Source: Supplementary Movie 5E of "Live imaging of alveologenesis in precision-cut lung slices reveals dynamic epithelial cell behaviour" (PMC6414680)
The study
The authors cut 300 µm thick living slices from the lungs of young mice (precision-cut lung slices), keep them in culture and film them for many hours, to watch how alveoli, the gas-exchanging airspaces, form after birth.

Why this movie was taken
It is an enlarged 3D view of one region of a longer-field movie (5A) of an untreated slice from a postnatal day 3 C57BL/6 mouse. The region includes an airspace that the paper calls a5; it is not labelled in the frames. Green is a FITC-conjugated antibody to EpCAM, a surface protein marking epithelial cell membranes; magenta is SiR-DNA, which labels the nuclei of all cell types. Nuclei without green around them may belong to other cell types. Widefield z-stacks (11 planes, 1 µm apart) were taken every 15 min, deconvolved and rendered as a volume. The printed clock (h:min:s) runs from 0:00:00 to 12:45:00. The box is about 75 × 90 × 10 µm, with scales on its edges.

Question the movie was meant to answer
What, if anything, do the epithelial cells in this region do over about 13 h, in relation to the airspace?

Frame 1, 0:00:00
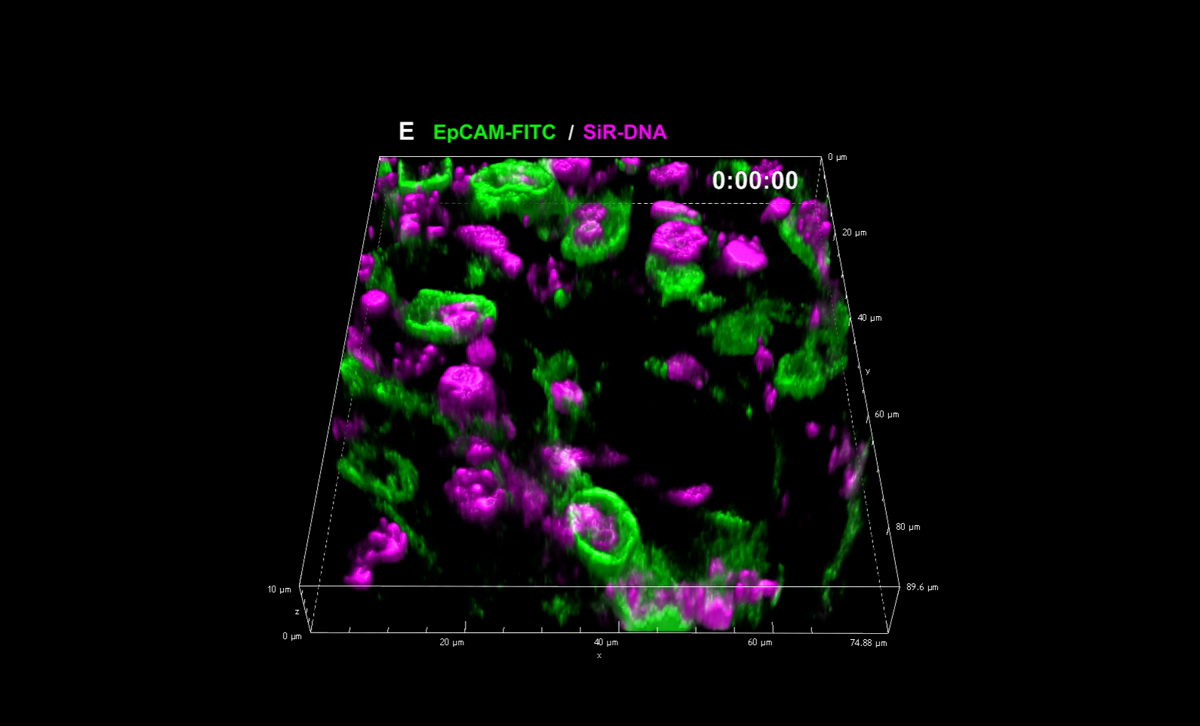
This is living lung from a three-day-old mouse, about when the simple sacs present at birth begin to give rise to alveoli. Epithelium lines each airspace: from other work, cuboidal type 2 cells make surfactant and can renew the lining, while type 1 cells spread into thin sheets for gas exchange. Behind them lie capillaries, fibroblasts and immune cells. How new alveoli arise is debated: the classical view is that walls grow in and subdivide the space, while other slice imaging favours epithelium ballooning out through contracting fibroblast rings (PMC11949025). The movie asks whether epithelial cells move or rearrange around an airspace. The slice has no breathing or blood flow, but it can still settle.

At the start, a cell-poor airspace occupies the centre and has no continuous EpCAM lining on its upper side, where it opens into the space above. An EpCAM patch beside a nucleus on its left flank faces two epithelial cells about 15 to 25 µm away across that opening, and a faint EpCAM thread marks the right flank. Several epithelial cells are compact, with EpCAM ringing a nucleus, and are probably type 2 cells, though EpCAM alone cannot prove that. Many nuclei lack an EpCAM border and probably belong to other wall cells. One EpCAM cup above the airspace holds two nuclear bodies, either two overlapping cells or one lobed or divided nucleus. A single frame shows no movement yet.

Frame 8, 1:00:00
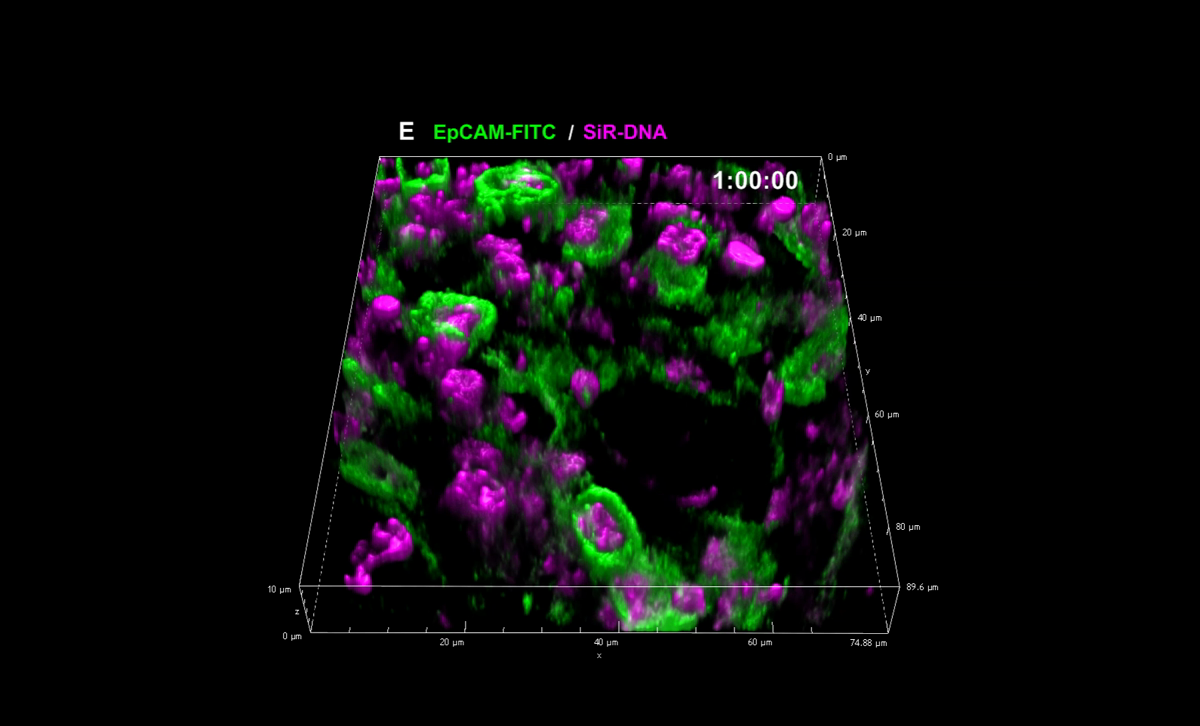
Epithelium begins to spread over the open upper side of the airspace. The EpCAM patch on the left flank, next to a nucleus, sends a thin process down the flank by 0:15, then widens into a veil whose edge advances about 7 µm across the opening by 1:00. The epithelium on the far side stays where it is, so the opening narrows from one side, from roughly 20 to 12 µm. A thin epithelial cell is probably extending here. Faint EpCAM spots also appear in the gap itself, so some of the change may be thin wall coming into the 10 µm volume. That cannot be a shift of the whole slice: in the wider movie of the same slice, epithelium at the other end of the field gains no EpCAM in this hour and keeps its outlines. A local change of depth or tilt remains possible, as a ringed cell far to the left turns into a nearly filled cap and new nuclei appear in several places.

The bright compact epithelial cells keep their places, so what moves so far is cell edges rather than whole cells. The patch belongs to the wall and was never free in the airspace. The cup's two nuclear bodies now look like one, giving no evidence of division.

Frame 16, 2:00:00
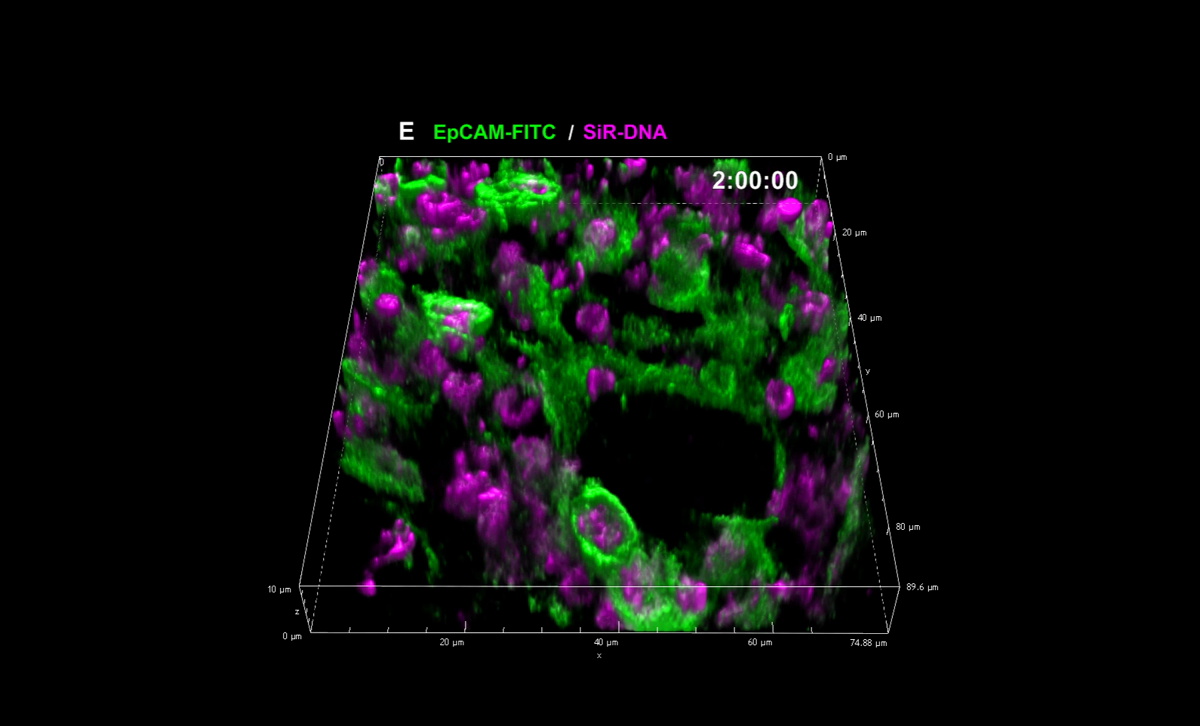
Epithelium now bridges the upper side of the airspace and separates it from the space above. Islands of EpCAM appear within the remaining gap by 1:15, the breaks shrink below about 2 µm by 1:30, and by 2:00 one strip joins the left-flank veil to the epithelium on the right. The EpCAM thread on the right flank also thickens, and a sharper edge appears along the lower margin. Thin epithelial processes meeting from both sides would give such a strip. Its islands formed before they were joined, though, so it did not simply grow from one tip, and a sloping thin wall entering the volume locally could look alike. Elsewhere in the same slice the epithelium is unchanged, which argues against the whole stack shifting in depth or more antibody binding everywhere.

The nucleus over the EpCAM cup fades, uncovering more of the cup, other nuclei dim, and nuclear fragments within the airspace vanish. SiR-DNA dims across the slice, even where cells stay still, so fading alone does not show that cells left or died. A round nucleus without an EpCAM border comes into view behind the strip, possibly a fibroblast or endothelial cell within the wall. The ringed cell at the lower left margin stays put, and the airspace remains open.

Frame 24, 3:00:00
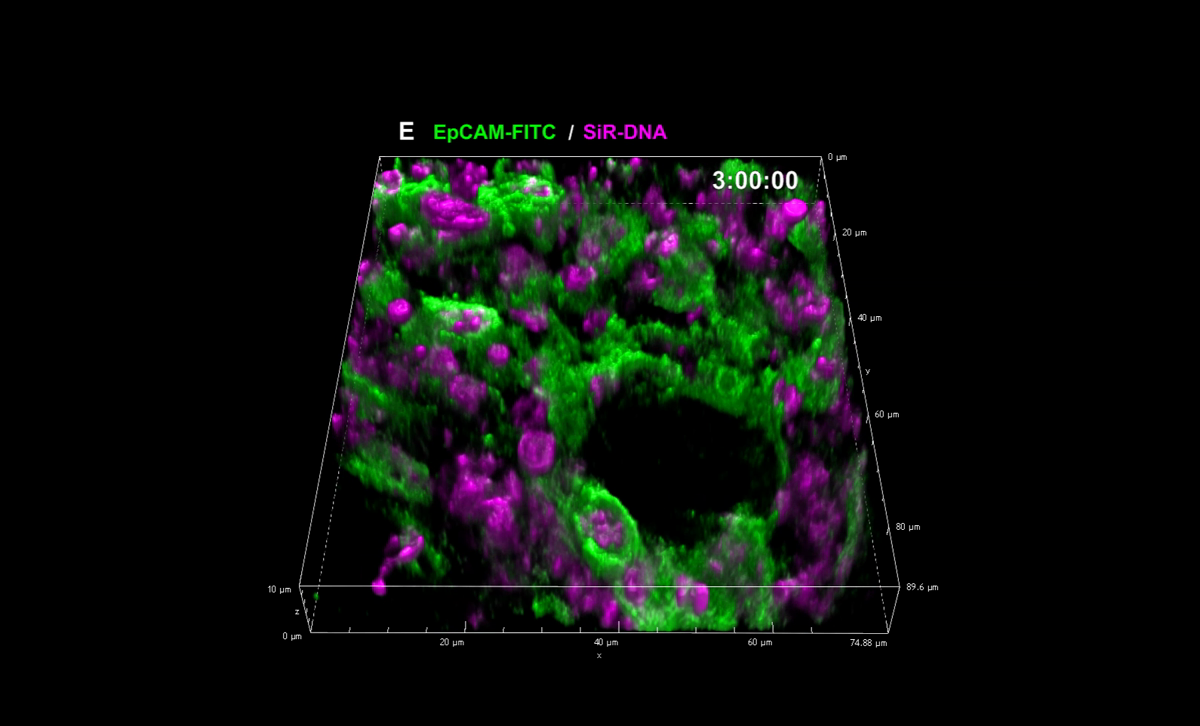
The epithelial lining changes most along the upper-left margin of the airspace, mainly after 2:30. By 2:45 a bright EpCAM ridge runs from the left-flank veil across the wall, above the round nucleus bordering the airspace. By 3:00 it forms an arch over a shallow, EpCAM-poor recess, and that nucleus is largely obscured. A thin epithelial sheet may be bending or drawing back here, while the neighbouring stretch of wall to the right, with its small EpCAM ring, stays nearly still. That makes a purely sideways slice drift unlikely, but the ridge appears within a single 15 min step, so a curved wall shifting locally in depth could produce the same arch.

The right flank becomes better lined, as its thin EpCAM thread thickens and reaches up to the upper wall. EpCAM also fills in along the lower margin and around the slit behind the wall, while a rounded, EpCAM-unbordered nucleus emerges beside the left flank by 2:30. The ringed epithelial cell, probably type 2, holds its position at the lower left margin. The lining is more complete than an hour ago, with no clear migration of whole cells and no closure of the airspace.

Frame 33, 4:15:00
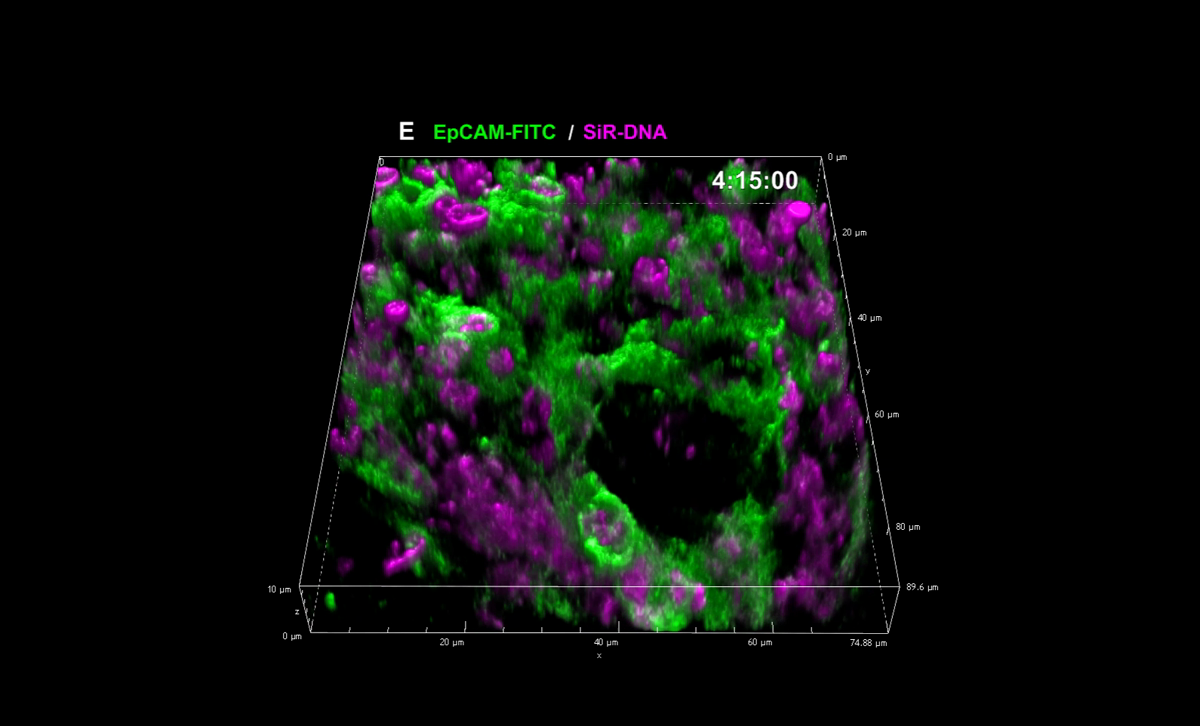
The upper wall of the airspace now looks like a thin septum. By 3:45 two EpCAM strands, joined at the left and right, enclose a narrow gap containing nuclei without EpCAM borders. This would fit two epithelial faces around a core of fibroblasts or capillary cells, although the gap could also be a small neighbouring airspace. The right flank also carries an unbroken EpCAM lining from about 3:15, so the border of the airspace is close to complete.

The arch and recess flatten into a straight strip by 3:30, then return at 4:00 within one 15 min step, so the lining is not bending in a sustained way. Small local changes in depth could cause this: nuclear fragments reappear in the airspace at 4:00, the rounded nucleus on the left flank fades by 3:45, and another nucleus sharpens above the wall. The two strands themselves persist through these changes, which favours a real wall with two faces. By 4:15 they are patchier, with a thick EpCAM cap remaining on the left.

The ringed, probable type 2 cell stays at the lower left margin, still oval and joined to an EpCAM strip along the wall. The airspace remains open, with no clear migration of epithelial cell bodies.

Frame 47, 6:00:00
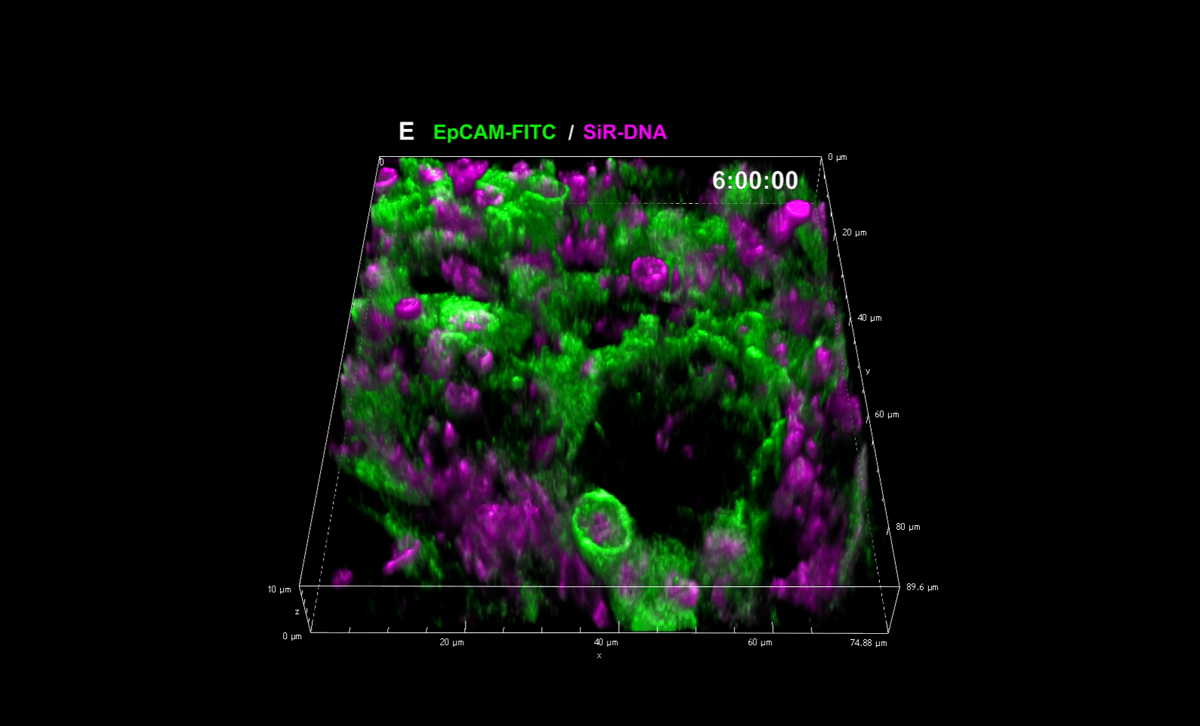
The upper lining of the airspace changes from a broad, double-stranded band into a single thin arch, so the airspace opens several micrometres further upward and looks rounder. The gap between the two EpCAM strands fills from the left, leaving a slit on the right at 5:15; then, by 5:45, the inner part of the band breaks up and fades, and at 6:00 mainly the outer strand remains. The two faces of a septum could be coming together as the wall thins, or the strands may have been two edges of one sloping, folded wall.

On the right, epithelium appears to extend. A spur of EpCAM leaves the right lining at 4:15, lengthens at 4:30, and by 5:45 to 6:00 runs as a broken line almost to the lower right wall, in front of the lining already there. The nuclear fragments in the airspace stay in place meanwhile, so sideways drift cannot explain it, though a thin sheet entering the volume could.

The probable type 2 cell also changes shape. It begins oval and tied to an EpCAM strip on its upper side, loses that strip, and by 6:00 is a clean round ring in almost the same place. It may be rounding up as it loses contact with its neighbour, or be cut at a different depth.

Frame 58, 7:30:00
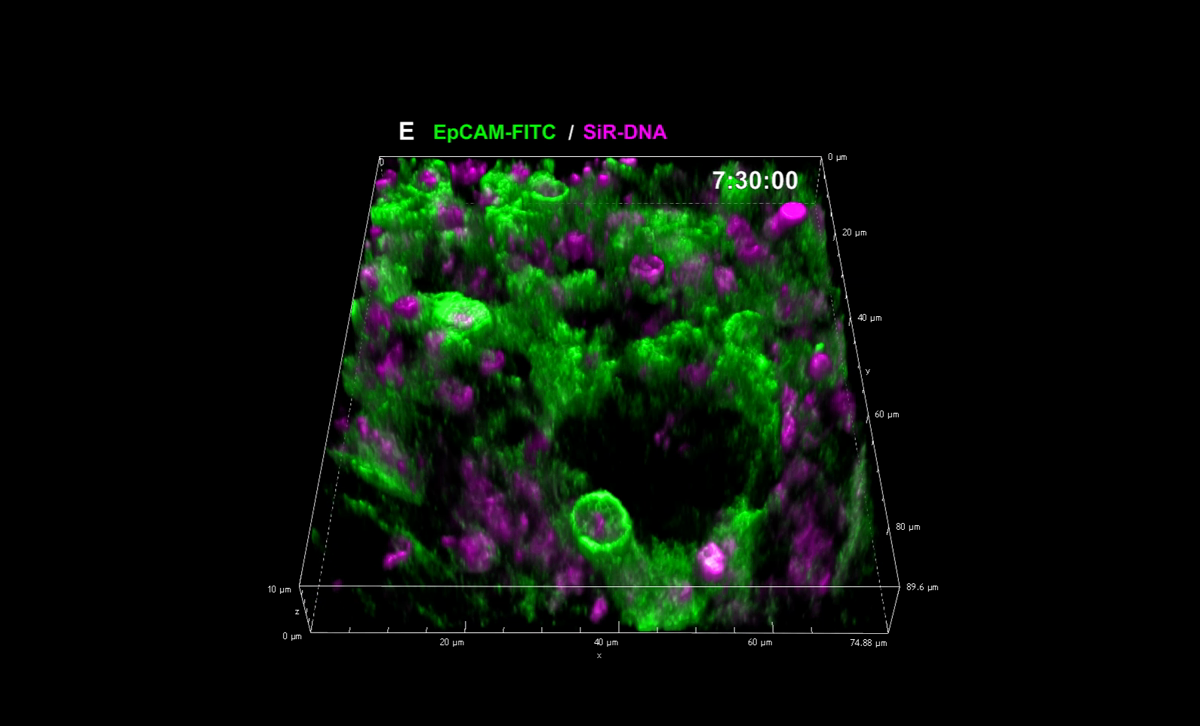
The EpCAM strand on the right flank completes its link: by 6:15 it runs unbroken from the upper right lining to the lower right wall, and it holds until about 7:15 before its lower half thins at 7:30. A thin epithelial process or cell edge may be stretched over this flank for about an hour, without forming a lasting lining.

The upper lining thickens again, so the widening I called progressive in the last note, which was in fact the loss of its inner strand, did not last. The thin arch breaks up by 6:15. A diffuse EpCAM veil fills in below it, with a nucleus within it from 6:30, and by 7:30 a broad band lowers the upper margin. Meanwhile the lower part of the left-flank veil fades, leaving the space wider and flatter and a gap in its EpCAM border above the type 2 cell. Epithelium could be shifting around the lumen, or a sloping wall could be changing depth locally, as a rounded EpCAM cap also emerges at the upper right; the frames do not separate these.

In the lower right wall, a blurred nucleus sharpens into a ring by 6:30, then looks compact and bright by 7:30. It may be coming into focus or condensing; division or death is unproven. The probable type 2 cell stays anchored at the lower left.

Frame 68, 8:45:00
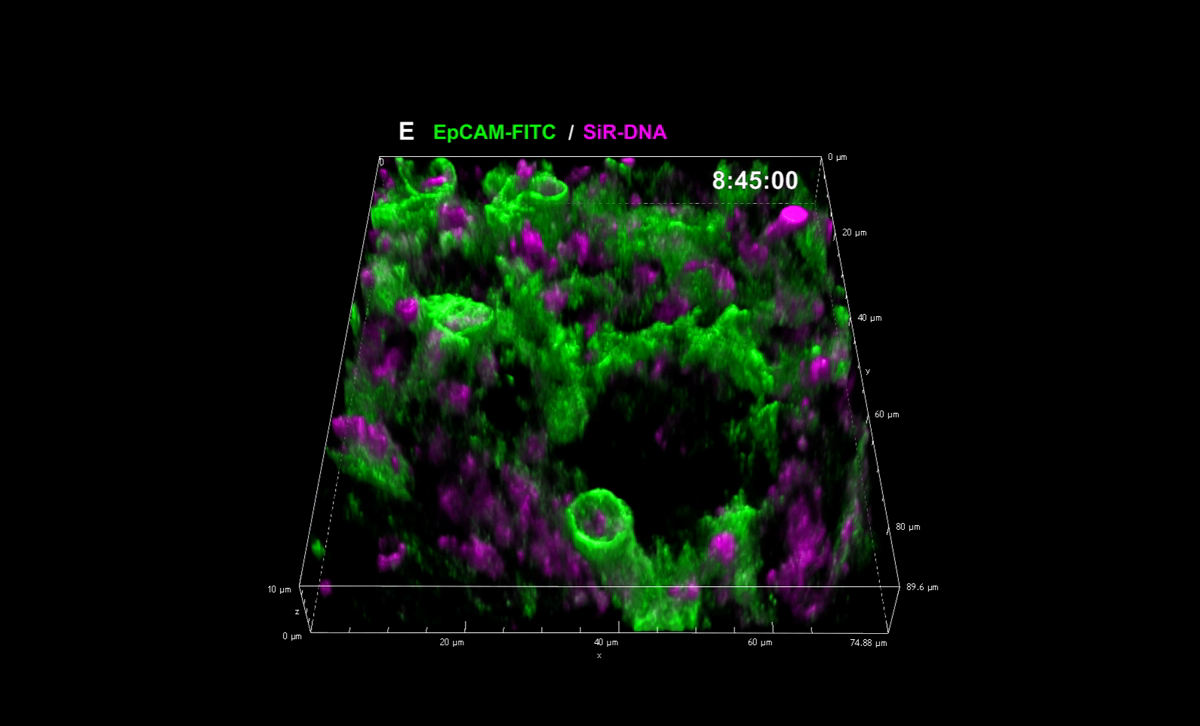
The clearest activity now is in a nucleus of the lower right wall. It elongates and puts out a side lobe by 7:45, bends into a curved band at 8:00, then rounds up and dims by 8:45, ending about 2 µm nearer the airspace. It lies within EpCAM-rich wall but has no clear EpCAM ring, so it could belong to an epithelial cell or to a leukocyte squeezing through the tissue, and two overlapping nuclei or a change of focus could contribute. The reshaping, with no separated daughters or lasting fragments, makes the division or death I raised earlier less likely.

The right flank loses its link: the lower half of the EpCAM strand is gone by 8:00, and only a ragged upper part remains, so that earlier bridge was temporary, whether it drew back or left the volume. EpCAM weakens modestly across the whole slice from 8:00 to 8:45, so some of the new patchiness is not local biology.

The upper lining thins again on its inner side by 7:45 and is an arch by 8:45, reopening the space upward. On the left flank, EpCAM gathers into a rounded lobe that ends short of the type 2 cell, leaving the wall between them poorly lined. The bright cell far left opens from cap toward ring and a new cup appears in the far left corner, so depth may be changing locally. The type 2 cell stays anchored.

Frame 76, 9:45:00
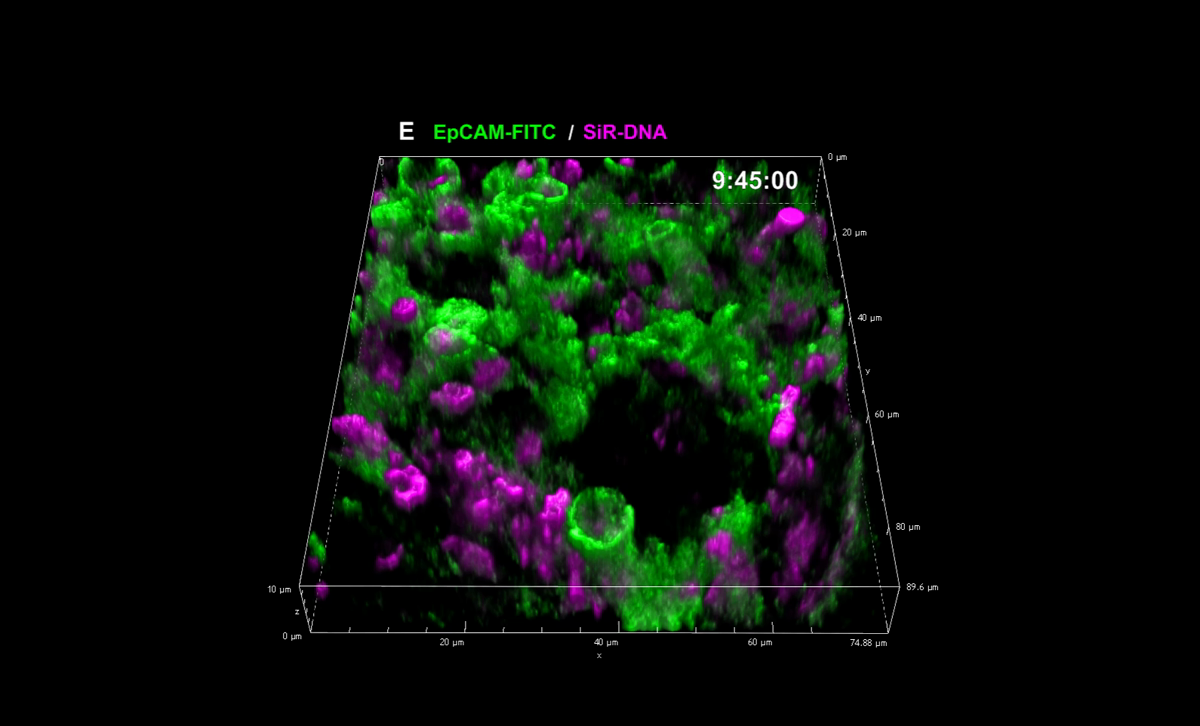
The most active cells are now ones without an EpCAM border, in the wall to the left of the probable type 2 cell. By 9:00 a nucleus there is drawn into a narrow streak, and by 9:15 it has a bright body trailing a thin thread. By 9:30 the thread is gone and compact, lobed nuclei stand in its place, one pressed against the type 2 cell. Farther left a nucleus resolves into a ring at 9:30. On the right flank a dim nuclear body at 9:30 becomes bright and pinched at 9:45. Mouse neutrophils and some monocytes have ring-shaped or lobed nuclei that deform as they squeeze through tissue, so some of these may be leukocytes moving in the wall, but they cannot be tracked individually at 15 min intervals, and injured cells can also have bright, compact nuclei.

Several left-wall nuclei sharpen together, so local depth change contributes. Just below the bright epithelial cell far left, a second EpCAM-bordered cell with its own nucleus comes into view at 9:30 and is a clear ring by 9:45. The upper lining thickens once more without closing the airspace. The type 2 cell stays anchored, but from 9:30 the upper part of its ring breaks into a ragged, open cup, and its nuclear signal weakens.

